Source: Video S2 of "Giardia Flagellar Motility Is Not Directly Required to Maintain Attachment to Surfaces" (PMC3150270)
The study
The authors ask what part flagellar beating plays in the attachment of Giardia intestinalis trophozoites (strain WBC6) to surfaces. Trophozoites have eight flagella in four pairs: anterior, posteriolateral, ventral and caudal. One approach is an antisense morpholino, electroporated into the cells, that blocks translation of PF16, an axonemal central pair protein. The control is a morpholino with five mismatches (mispair).

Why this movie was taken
To record flagella and cell form in live cells on glass, by DIC (no fluorescent marker; grey relief is optical contrast). The caption lists three movies: A, mispair control, 24 h after electroporation; B, anti-PF16, 48 h; C, anti-PF16, time not stated. Each usable frame shows one field, so they probably play one after another in that order; where they change is not known. The methods give 36-45 images per second. A clock is printed bottom left and may restart between clips; scale bar 10 µm, bottom right.

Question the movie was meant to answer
How do the flagella and cell body look and move in anti-PF16 cells and in control cells?

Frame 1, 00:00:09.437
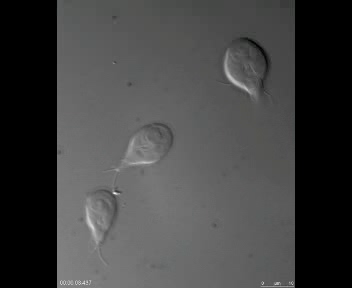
These are Giardia trophozoites, binucleate parasites that hold onto surfaces with a ventral disc, a spiral microtubule sheet at the front of the underside. Eight axonemes start between the nuclei, run through the cytoplasm and exit as four flagellar pairs. Dynein slides the outer doublets to bend each 9+2 axoneme, and the central pair helps coordinate that sliding; in Chlamydomonas, loss of PF16 destabilises a central pair microtubule and paralyses the flagella. A long-standing model holds that ventral flagellar beating draws fluid from under the disc to create suction. Blocking PF16 translation tests whether attachment needs that beating.

All three cells here keep the teardrop form, with a broad anterior and a tapered tail, and curved relief in the anterior half of the lower two probably marks the disc. Flagella have been built and extend from the cells: thin filaments leave the flanks of the most distant cell, and the middle and lower cells trail probable caudal flagella, one reaching a refractile particle beside its neighbour. The soft tail of the distant cell could mean flagellar beating or simply poor focus. One still cannot show beating or attachment, nor establish whether these are control or anti-PF16 cells.

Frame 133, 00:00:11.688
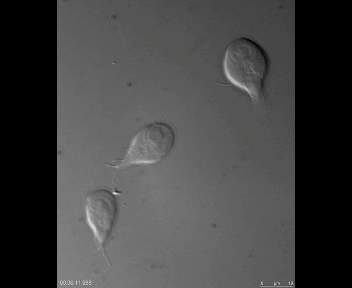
These are the mispair controls, as the on-screen title states, so PF16 translation should be intact, and their flagella keep beating. Under the posterior body of the middle cell, wavy relief rearranges in view after view without stopping, probably the ventral flagella passing bending waves too fast for views 0.1 s apart to follow. In the distant cell, one flank flagellum whips between straight, hooked and S-shaped forms, sometimes blurring into a fringe, while the filament on the opposite flank barely moves, so activity differs between flagella. The lower cell's longer caudal flagellum behaves differently again: it starts curved and straightens slowly over about 2 s, more like a change of tone or passive drag than a beat.

The lower and distant cells hold their anteriors in place to within about 0.1 µm, consistent with disc attachment. The middle cell creeps forward by about 0.7 µm, mostly after 9.4 s, with one caudal flagellum still reaching the particle until the very end. Since beating accompanies both holding and creeping here, the control alone cannot say whether attachment requires it.

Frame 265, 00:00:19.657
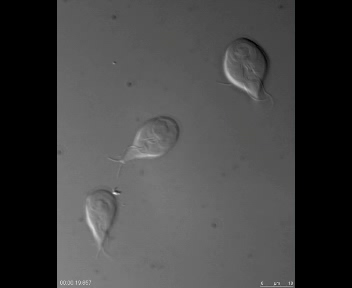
The middle control cell is now creeping forward over the glass in fits and starts while its flagella keep beating. Its front hops about 0.5 µm near 12.2 s, just as its tail swings and its caudal flagellum pulls clear of the stationary particle, then slows and almost stalls from about 13.7 to 16.9 s, and speeds up again after 18.6 s, for about 2.4 µm in all without clear turning. The hop may mean that the flagellum had tethered the cell to the particle, although the tail swing alone could explain it. Its neighbours shift by less than about 0.2 µm, so thrust from its own flagella is more likely than fluid flow. Such slow travel suggests that its disc grips only loosely or is skimming.

Under its posterior body, wavy relief re-forms throughout while the cell outline stays sharp, which strengthens the case for ventral flagellar waves over focus drift. The distant cell's flank flagellum continues to whip between curved forms, while the opposite flank filament stays almost still. The lower cell's longer caudal flagellum swings outward between about 16 and 19.6 s, while its shorter partner keeps its place. Both cells beat without travelling, consistent with firm attachment.

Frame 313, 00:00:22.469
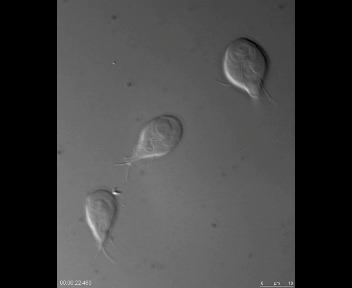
The middle control cell advances a further 1.2 µm but does not glide steadily: its front moves until about 21.5 s, with a half-micrometre step just before, and then stalls. Its narrow tail first swings to one side and then, from about 21.1 s, comes back by about 2.5 µm past its starting line. The return continues while the front is stalled, so the posterior body is flexing and not merely being carried along. In other work, the caudal axonemes and their associated microtubules are linked to such flexion; whether it steers or drives this cell is unclear. Wavy relief under the posterior body keeps re-forming, consistent with continued ventral beating.

In the lower cell, filaments appear for single views on the flanks, ahead of the two at the tail tip, and then vanish, as fast-beating flagella would. This supports naming the tip filaments as the caudal pair; the flank pair is probably posteriolateral. The distant cell's flank flagellum goes on alternating between curved and straight. Neither cell travels, so active flagella and a moving tail do not by themselves displace a cell, presumably because the disc holds its front.

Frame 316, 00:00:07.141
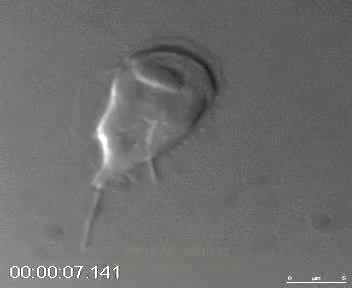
This is a different trophozoite in a new clip, so its shape is not something the control cells changed into. Caption order suggests an anti-PF16 cell at 48 h, in which PF16 would be depleted while the axonemes made earlier remain.

The cell has still built and kept flagella. A straight filament about 5 µm long, probably one caudal flagellum or the pair lying together, extends from the tail, and a shorter straight one leaves the posterior flank. Straight, sharp shafts would fit axonemes that no longer propagate bends, but one still cannot show paralysis, and the faint curved fringe beside the tail could be ventral flagella, moving or not.

The body is less regular than the controls' teardrops, with one angular, indented flank and a tail set to one side. Faulty flagella might distort the posterior body, but tilting, partial detachment or electroporation damage could do the same. The oval relief at the anterior may be part of the disc; whether it grips cannot be judged yet.

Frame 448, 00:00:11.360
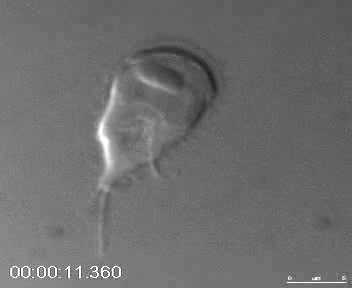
This is confirmed as an anti-PF16 cell, labelled as having short, atypical flagella, and those flagella are not still. The caudal filament jumps through roughly 20° in under a quarter of a second at about 8.4 s, then keeps swinging back and forth by 10 to 20°, irregularly and about once a second or faster. Its shaft stays almost straight and the tail tip shifts with the first jump, so the movement looks more like tail flexion or pivoting at the base than a bending wave along the axoneme. At about 5 µm the filament is shorter than the 8 µm average for normal caudal flagella (PMC6992383). The flank filament, with about 2 µm exposed, continues a nearly straight rod under the posterior body and changes angle slightly, and one or two more short projections stand along the rear edge. Such stubs suggest that PF16 loss impairs flagellar assembly or maintenance as well as beating.

Relief beside the rod rearranges, so residual ventral flagellar movement is possible. The anterior and its oval relief stay within about 0.1 µm while the tail moves, consistent with disc attachment, but this cannot yet show holding without ventral beating.

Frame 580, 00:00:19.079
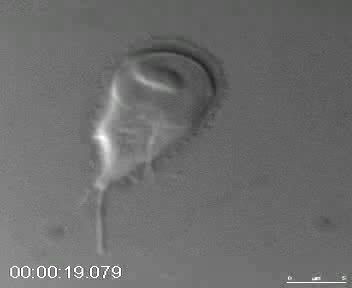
The anti-PF16 cell holds its anterior in place for nearly 8 s while its caudal filament keeps flicking from side to side. The swings are irregular, mostly 10 to 25°, and the largest reverse within about a third of a second, as at 15.1 and 17.2 s, with pauses of a second or more between them. The shaft stays almost straight and the tail base shifts much less than the tip, so pivoting or residual bending near the base seems likelier than whole-tail flexion. Passive drift is unlikely for such abrupt, repeated reversals, although even these views may undersample the fastest movement.

The rod under the posterior body barely changes curvature, whereas the controls' wavy relief kept re-forming, which fits impaired bend propagation. Its exposed end grows faint after about 12.5 s, probably by leaving focus. Relief beside the rod still flickers, so some beating may remain. A faint short filament, possibly another stunted flagellum, shows intermittently beside the tail base.

The steady anterior suggests that the disc can hold without vigorous ventral waves, but nothing here tests its grip.

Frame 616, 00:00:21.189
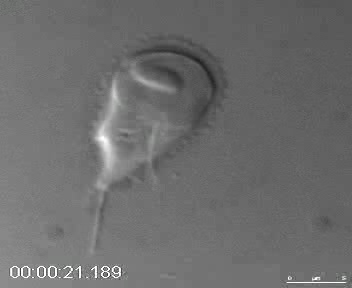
The anti-PF16 cell keeps its anterior fixed while its caudal filament flicks out and back several times in 2 s. It moves by about 15° between roughly 19.1 and 19.6 s, returns part-way by 20.1 s, swings beyond its starting line near 20.6 s and reverses by nearly 20° within about 0.1 s, then drifts slowly back. This stop-start movement, with a nearly straight shaft and a fairly still tail base, again points to pivoting near the base. The straight shaft is weak evidence of PF16 loss, because the controls' caudal flagella also showed slow changes of curve and no clear travelling wave, and in other work not all Giardia flagellar pairs have typical waveforms (PMC4931700).

The ventral region is more informative. The rod under the posterior body holds its curvature while only its exposed tip changes angle slightly, consistent with an axoneme that cannot propagate bends well. Relief beside it briefly changes orientation, so weak beating of another flagellum is possible, though compression blurs this detail.

The short filament beside the tail base fades from view; overlap or focus could explain this. The unmoving anterior remains consistent with disc attachment, but its strength is untested.

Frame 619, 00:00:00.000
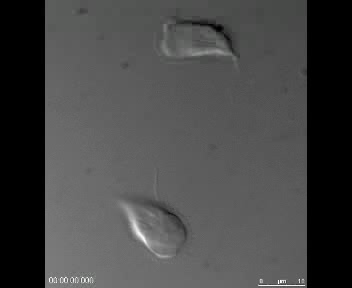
These are two different trophozoites in a new clip, and the caption order makes them probable anti-PF16 cells, so the change of form is not something the previous cell did.

Each cell clearly shows only one external filament. The upper cell carries a fairly straight filament about 4 µm long at its tail, probably caudal. The lower cell has one about 6 µm long, gently curved, leaving its flank well forward of the tail, so probably posteriolateral or ventral. Eight flagella should emerge, so this could reflect failed assembly or maintenance after PF16 loss, but thin flagella that are out of focus or beating fast would also vanish.

The lower cell keeps the normal teardrop, whereas the upper has a blunt, nearly square front and a skewed tail. Depletion therefore need not distort the body; tilt or electroporation damage could explain the upper cell. The lower cell's soft tail may be lifted or moving. Neither beating nor attachment can be judged yet.

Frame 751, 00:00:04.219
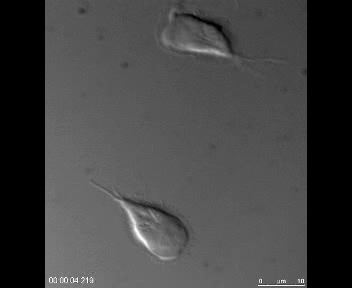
The title confirms that these are anti-PF16 cells, and the lower one repeatedly lifts its tail off the glass. The tail blurs at the start, from about 0.8 to 1.4 s and again from about 2.5 to 2.9 s, sharpening within about 0.3 s each time, while its front and the other cell stay sharp, which favours flexion over focus drift. Each time the tail comes down it brings back a caudal filament of about 8 µm with a short stub beside its base, so my reading of missing flagella was too strong. The flank filament fades as the tail drops, returns during the second lift, and arches along the flank at about 2.1 s, so it can bend. The front creeps forward by only about 0.5 µm, consistent with disc attachment.

The upper cell's tail bears two filaments, about 11 and 6 µm long, possibly the caudal pair. The longer swings and curves, dipping toward the shorter one at 3.4 s and then bending into a shallow S within 0.2 s, so it is neither rigid nor clearly paralysed. The cell's square outline softens within about 0.6 s as its bent tail straightens, so that squareness was a transient pose.

Relief under the lower cell's posterior body rearranges, so some ventral movement probably persists despite the knockdown.

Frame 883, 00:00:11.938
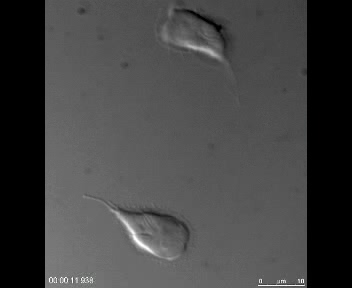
Both anti-PF16 cells flex their tails while their anteriors stay nearly in place, so this movement persists despite the knockdown. The lower cell lifts its tail four more times, near 4.9, 5.9, 7.3 and 9.5 s, each for less than about 0.4 s, and its front moves only about 0.4 µm in the whole interval. Its tail base also ends about 2 µm to one side, shifting in steps that span lifts, as if the tail is set down in a new place. Its caudal filament folds into a hook near its tip at 8.7 s, opens out over about 0.7 s and swings across, so this shaft is not rigid; residual axonemal bending or fluid drag could curve it. Streaks under the posterior body keep rearranging, consistent with some ventral beating. Incomplete PF16 depletion may explain both.

In the upper cell, the tail curls sharply toward one flank by about 8 s, partly straightens, then bends again. Its visible caudal filament changes direction repeatedly and ends roughly 70° from where it began. The front squares off again during the strongest curl, supporting a changing pose rather than fixed damage.

The nearly fixed fronts fit disc attachment, but do not show holding without ventral beating.

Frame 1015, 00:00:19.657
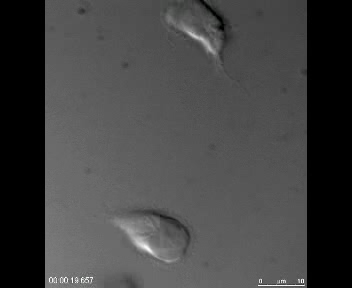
The two anti-PF16 cells now differ in how well they hold. The upper cell's anterior sweeps sideways by about 3 to 4 µm as its body turns by about 15°, while its tail base shifts by only about 1 µm and the lower cell stays put. A turn of that size about the tail accounts for the whole sweep, so the cell is pivoting rather than gliding forward, and part of its front leaves the field. Its disc therefore probably skims or grips only partly. Tail flexion or residual flagellar thrust could swing it. Its caudal filament swings and curves strongly, most clearly at 13.4 and 14.8 s, so it is not rigid, though passive drag could contribute.

The lower cell goes on lifting its tail, and for longer: after a brief lift near 13.3 s it rises again at about 14.8 s, stays up for 1.4 s from 16.1 to 17.5 s, and rises at 18.6 and 19.6 s. The tail and its filament blur and sharpen each time while its front and the other cell stay sharp, which favours flexion over focus drift. In other work, caudal axonemes and associated microtubules are linked to such flexion, which appears to persist here. Its front moves only about 0.5 µm, suggesting that its disc withstands these bends.

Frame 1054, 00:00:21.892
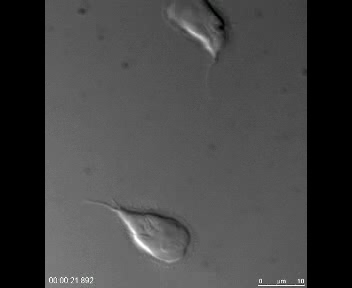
The lower anti-PF16 cell drops its lifted tail back to the glass within 0.4 s and keeps it there for about 2 s, so the lift is a reversible flexion that the knockdown has not abolished. Its front does not shift measurably through this return, consistent with a disc that holds while the posterior moves.

Its caudal filament, about 8 µm long, changes from curved to nearly straight and curved again, while the stub of about 2 µm seen earlier still stands beside its base. About 8 µm is the normal average for a caudal flagellum (PMC6992383), so only the stub looks stunted; defective assembly or maintenance after PF16 loss would fit, though it may belong to another pair or be partly out of focus. Under the posterior body, rods that change only slightly give way to looped relief again at the end, so ventral movement looks weak and intermittent rather than abolished, with no clear travelling wave.

The upper cell's turning has nearly stopped. Its tail straightens and then curls, and its caudal filament swings irregularly through about 45°, disappearing briefly at 21.5 s. The tail probably carries the filament, with any axonemal bending unresolved.

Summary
Giardia grips with a ventral disc at its front, while eight axonemes, bent by dynein, move flagella along the flanks, underside and tail. PF16 belongs to the axonemal central pair, which helps coordinate that bending.

In the mispair controls (clock 7.7–22.5 s), teardrop cells kept re-forming wavy relief beneath the posterior body, probably from ventral beating, and one flank flagellum whipped continually. Two cells held their places, while the middle one crept forward about 4 µm in fits and starts, so beating accompanied both holding and travel.

The first anti-PF16 cell (7.1–21.2 s) kept its front in place. Its nearly straight caudal filament flicked irregularly through 10–25°, often in a fraction of a second, while a rod beneath its posterior body barely changed curvature.

Of the second pair of anti-PF16 cells (0–21.9 s), the upper curled its tail, then swung its front about 4 µm around its tail base between 11.9 and 19.7 s. The lower lifted its tail about a dozen times, for 1.4 s from 16.1 s in the longest lift, while its front crept only about 1.3 µm overall. Posterior flexion therefore persisted, and the ventral relief still rearranged at times, suggesting residual beating.

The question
The movie answers this partly. Control flagella look active, with repeated ventral waves beneath teardrop bodies throughout the control clip. Anti-PF16 cells still build flagella, but some look stunted: the 5 µm caudal filament, flank stub and rear-edge projections in the first anti-PF16 clip, and the 2 µm stub beside a caudal filament in the second. Length varies, however: the lower cell of the second clip has a caudal filament near the normal average of 8 µm (PMC6992383), and the upper cell a filament of about 11 µm at 4.2 s. Ventral waves look weaker, not clearly abolished, and external filaments still swing and curve. Bodies are angular or curled in two cells, yet teardrop-shaped in the third. With three cells per condition, differing magnifications and focus, and views too far apart to follow waves, beat frequency cannot be measured. Fixed fronts suggest attachment, but grip was not tested.

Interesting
1. Caudal filaments kept moving in anti-PF16 cells while ventral relief looked weak, so flagellar age might matter. In other work, the caudal flagella are the oldest pair (PMC8422661), whereas ventral and posteriolateral flagella are built anew at division (PMC6992383), so the new ones might lose PF16 first. Confidence is low, because one caudal filament was short and normal caudal flagella may beat differently. Comparing PF16 level with polyglycylated tubulin, which marks inherited flagella (PMC4931700), in each flagellum would test this.

2. Tail lifting and curling continued in anti-PF16 cells, suggesting that posterior flexion needs little PF16. The three controls flexed their tails sideways but showed no such repeated lifting, which may be chance in so few cells. Confidence in the flexion is high; independence from PF16 is uncertain because depletion may be incomplete. Tracking tail angle against PF16 level in each cell, and perturbing the caudal microtubules, would test it.

3. One control cell crept forward and one anti-PF16 cell pivoted about its tail, while their neighbours stayed nearly put. Both could reflect the skimming stage that precedes full disc contact (PMC3439489), with ventral thrust driving the first and tail flexion turning the second. Confidence in the movements is good, but in their causes low. TIRF or interference-reflection imaging of disc contact, with calibrated flow to measure grip, could separate skimming from partial detachment.

